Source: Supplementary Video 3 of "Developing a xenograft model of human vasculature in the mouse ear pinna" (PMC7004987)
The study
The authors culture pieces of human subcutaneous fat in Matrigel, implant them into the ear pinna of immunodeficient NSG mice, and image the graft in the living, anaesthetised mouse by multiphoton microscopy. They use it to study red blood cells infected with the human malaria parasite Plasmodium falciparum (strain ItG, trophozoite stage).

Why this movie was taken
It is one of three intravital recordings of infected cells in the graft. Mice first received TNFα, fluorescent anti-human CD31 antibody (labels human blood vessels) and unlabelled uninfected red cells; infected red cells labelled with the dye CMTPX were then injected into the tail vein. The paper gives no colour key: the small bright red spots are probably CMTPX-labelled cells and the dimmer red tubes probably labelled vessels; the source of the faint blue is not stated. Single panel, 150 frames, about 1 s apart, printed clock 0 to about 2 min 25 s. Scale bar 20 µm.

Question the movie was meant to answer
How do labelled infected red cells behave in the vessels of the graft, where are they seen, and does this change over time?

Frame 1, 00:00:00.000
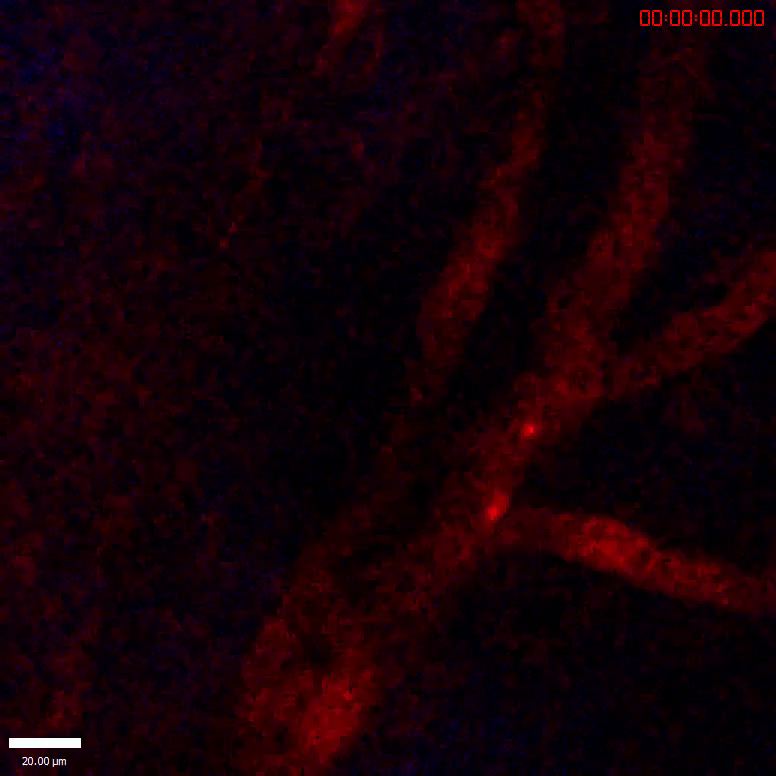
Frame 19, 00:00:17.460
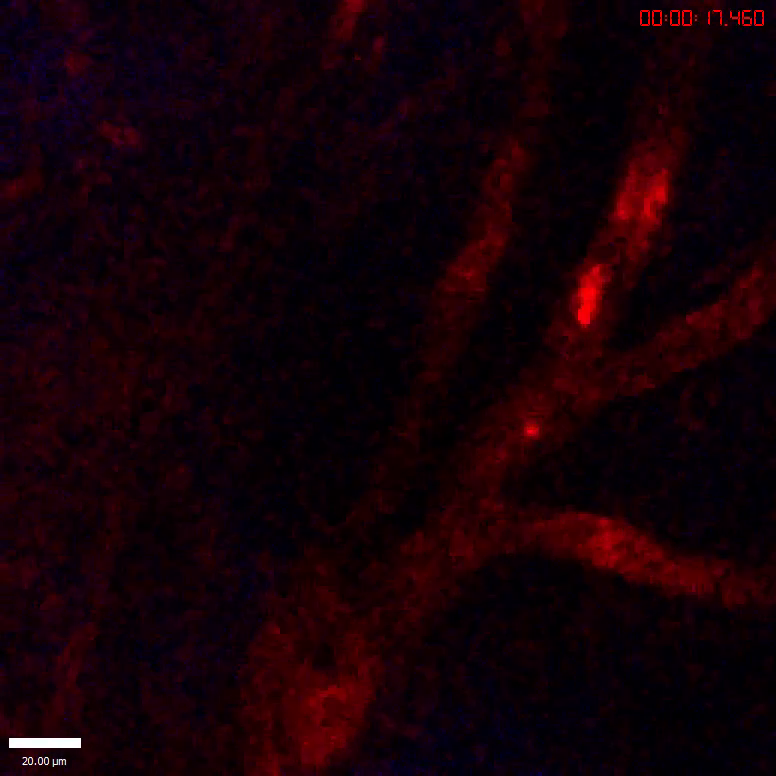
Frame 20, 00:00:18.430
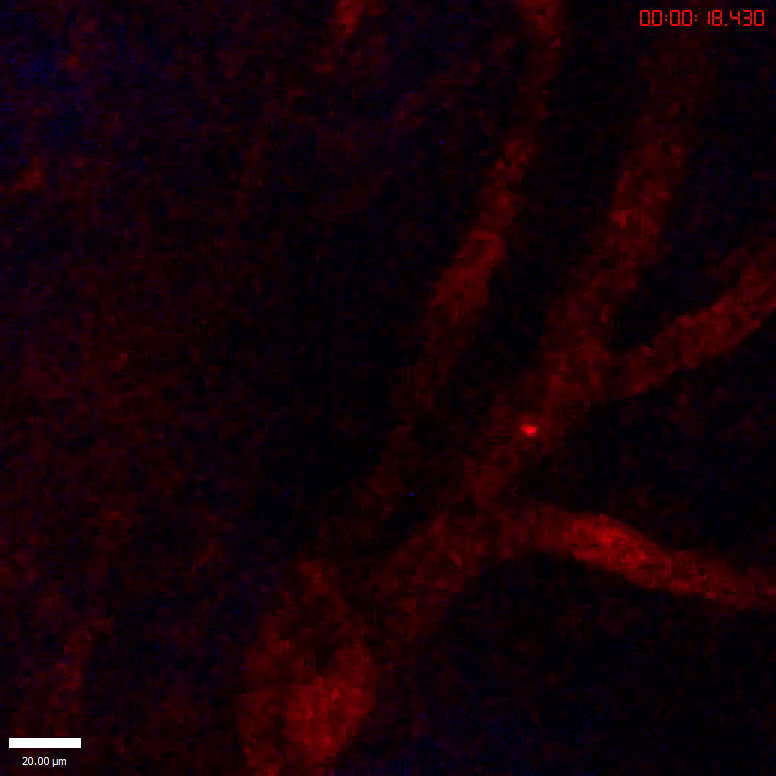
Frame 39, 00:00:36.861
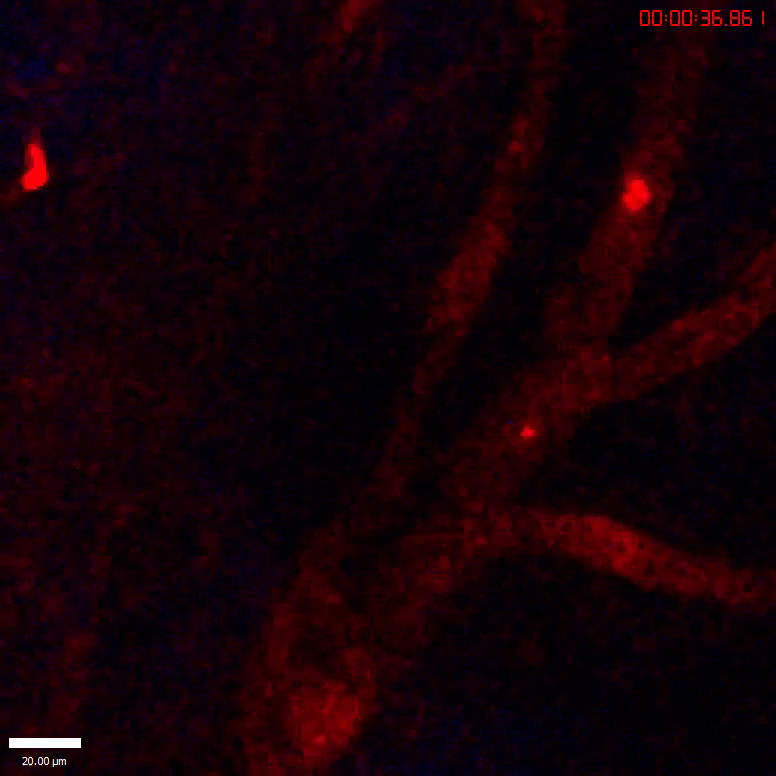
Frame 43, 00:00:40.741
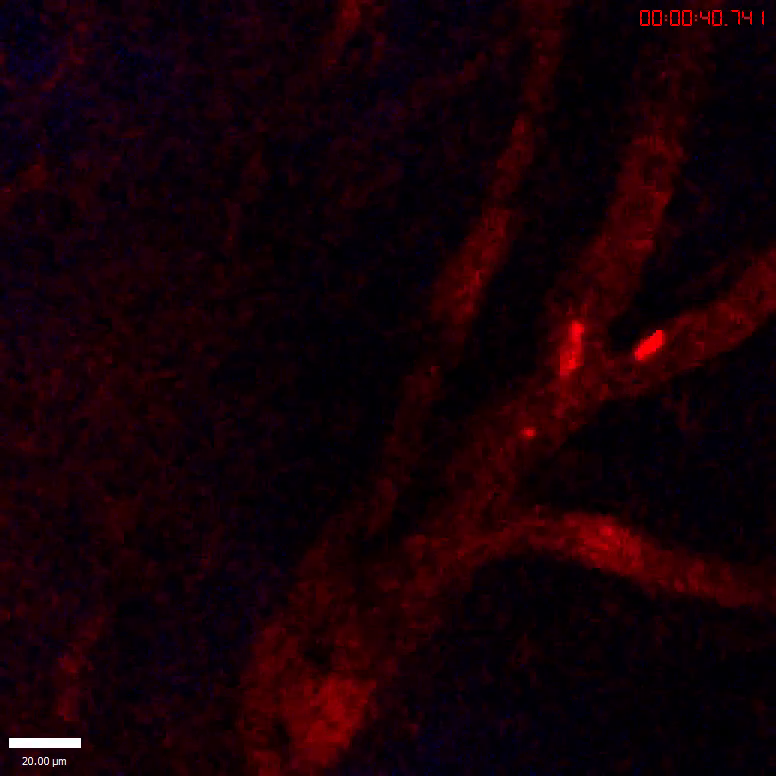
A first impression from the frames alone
Retention builds up around a small, early-held body. Frames: a body about 4 µm across holds one spot for about 106 s. A larger cell or cluster then occupies that spot from frame 111 to the end, and a second held body sits about 13 µm along the same wall. The rest of the imaged wall keeps almost nothing, apart from a possible upper-arm hold in the last 6 s. Inference: an early arrest may seed later ones by direct snagging or by making a sheltered wake, or all of them may mark one receptor-rich or slow-flow patch. Knowledge: PfEMP1 binding to ICAM-1 or CD36 on TNF-activated endothelium could hold cells, but no receptor is shown here.

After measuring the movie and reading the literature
Infected red cells pile up at one spot
In living grafts of human blood vessels, a larger labelled cell or cluster lodged against a small labelled body already held at the wall in 2 of 3 movies (one event each), but whether the first body caused the later arrest is untested.

First, what is missing: whether an early arrest causes later ones needs arrest positions weighted by flow and traffic over many fields, a receptor map, and labelled uninfected cells. None is available here, so cause is untested.

What is seen is real. A small labelled body, about 3.5 µm wide, sits at the side-branch-side wall of the trunk below a fork from frame 1 to 110, creeping about 3 µm while the picture drifts about one pixel. Between frames 110 and 112 the bright area jumps from 96 to 765 pixels, and the spot stays large to the end. The newcomer lies on the lumen side; the wall-side lobe is probably the old body.

The second hold, 13-15 µm along the wall, needs correcting. A dim streak from the small body toward it appears at frames 83-87, before the first spot enlarged, and brightens in steps at 127 and 142. An out-of-focus slow cell, caught material or a string could look like this. A third body lingers in the upper arm, some 65 µm away, in the last 6 s, so slow stays are not confined to this patch.

The join onto a small body occurs in 2 of 3 movies, once in each. In Video 2 a small body arrests at frame 43 and a larger cell joins at 122, but the other two later arrests, at 48 and 75, lay farther along the same wall. Video 1 shows no such build-up.

Evidence divides. For seeding: direct contact, on 1-2% of the traced wall, though chosen after seeing the result. Against it: in the main movie one retained capture among about nine near contacts (six without lasting growth before, two afterwards), and the second site's early start. Detected traffic also rises about fourfold, noise included. I put a retentive patch with rising traffic at about 60% and seeding at about 22%; these are judgements, since neither receptor nor flow was measured.

The paper displays the events: Figure 4c arrows this spot at four times and the text calls them collections of infected cells around junctions; Figure 4b shows the Video 2 case. Order and spacing are not analysed in what I read. The nearest paper opened, PMC6538777, already reports binding in perfused brain microvessels that started with a few infected cells and extended over time. What remains is a small early body preceding a larger arrival in living grafts, two events in all: a new case of a known behaviour.

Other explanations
(1) Seeding: the early body snags or shelters later cells. About 22%. For: 2 contact events in 2 movies; in Video 2 two cells also line up touching. The streak starting at the body could be material caught in its wake. Against: 1 retained capture in about 9 near contacts in the main movie; only 1 of 3 later stays there and 1 of 3 later arrests in Video 2 was on the small body. Near contacts in Video 2 were not counted.
(2) A string or tether (for example von Willebrand factor/platelet) at the small body. About 7%. For: streak, frames 83-110. Against: no marker; an out-of-focus slow cell looks the same.
(3) Held cells moving into focus. About 6%: unlikely for site 1 (growth within 2 frames, control spots steady), plausible for the gradual part of site 2.
(4) Traffic-driven chance alone. About 5%.
The small body may be an infected cell partly out of plane, a fragment, platelet, leukocyte or labelled debris. In Video 2 it appears suddenly at frame 43, suggesting it is blood-borne there.

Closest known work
PMC6538777 (passages opened) is nearest: IT4var19 infected cells in perfused 3D brain microvessels show a 'distinctive concentrated binding pattern' that 'started with a few IE and extends over time', with time-lapse of a growing cluster; the clustered movie is from a low-stress region. Same: local arrests growing under flow. Differs: EPCR-binding line, engineered vessels. Left as new: a small early body with a later larger arrival in contact, in living grafts, n = 2 events.
PMC7004987 (source, opened): same events displayed as collections at junctions.
PMC2754995 (opened, no match to search words).
Openings only: PMC13507170, PMC2323294, PMC6053440, PMC3561179, PMC3228770.

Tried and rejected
Drift and spliced/duplicate frames: rejected.
Global focus change as cause of the site 1 jump: not supported.
Site 2 as a consequence of the frame-111 arrest: its onset is earlier, so rejected for onset; later steps (127, 142) could still depend on it.
First random-wall test returned 0 because the body lies inside the traced edge; redone from the nearest wall point, post hoc.
Not run: traffic-weighted arrest statistics, near-contact counts in Video 2, flow mapping (1 s frames see most passing cells only once). Not possible here: uninfected-cell control, receptor map.

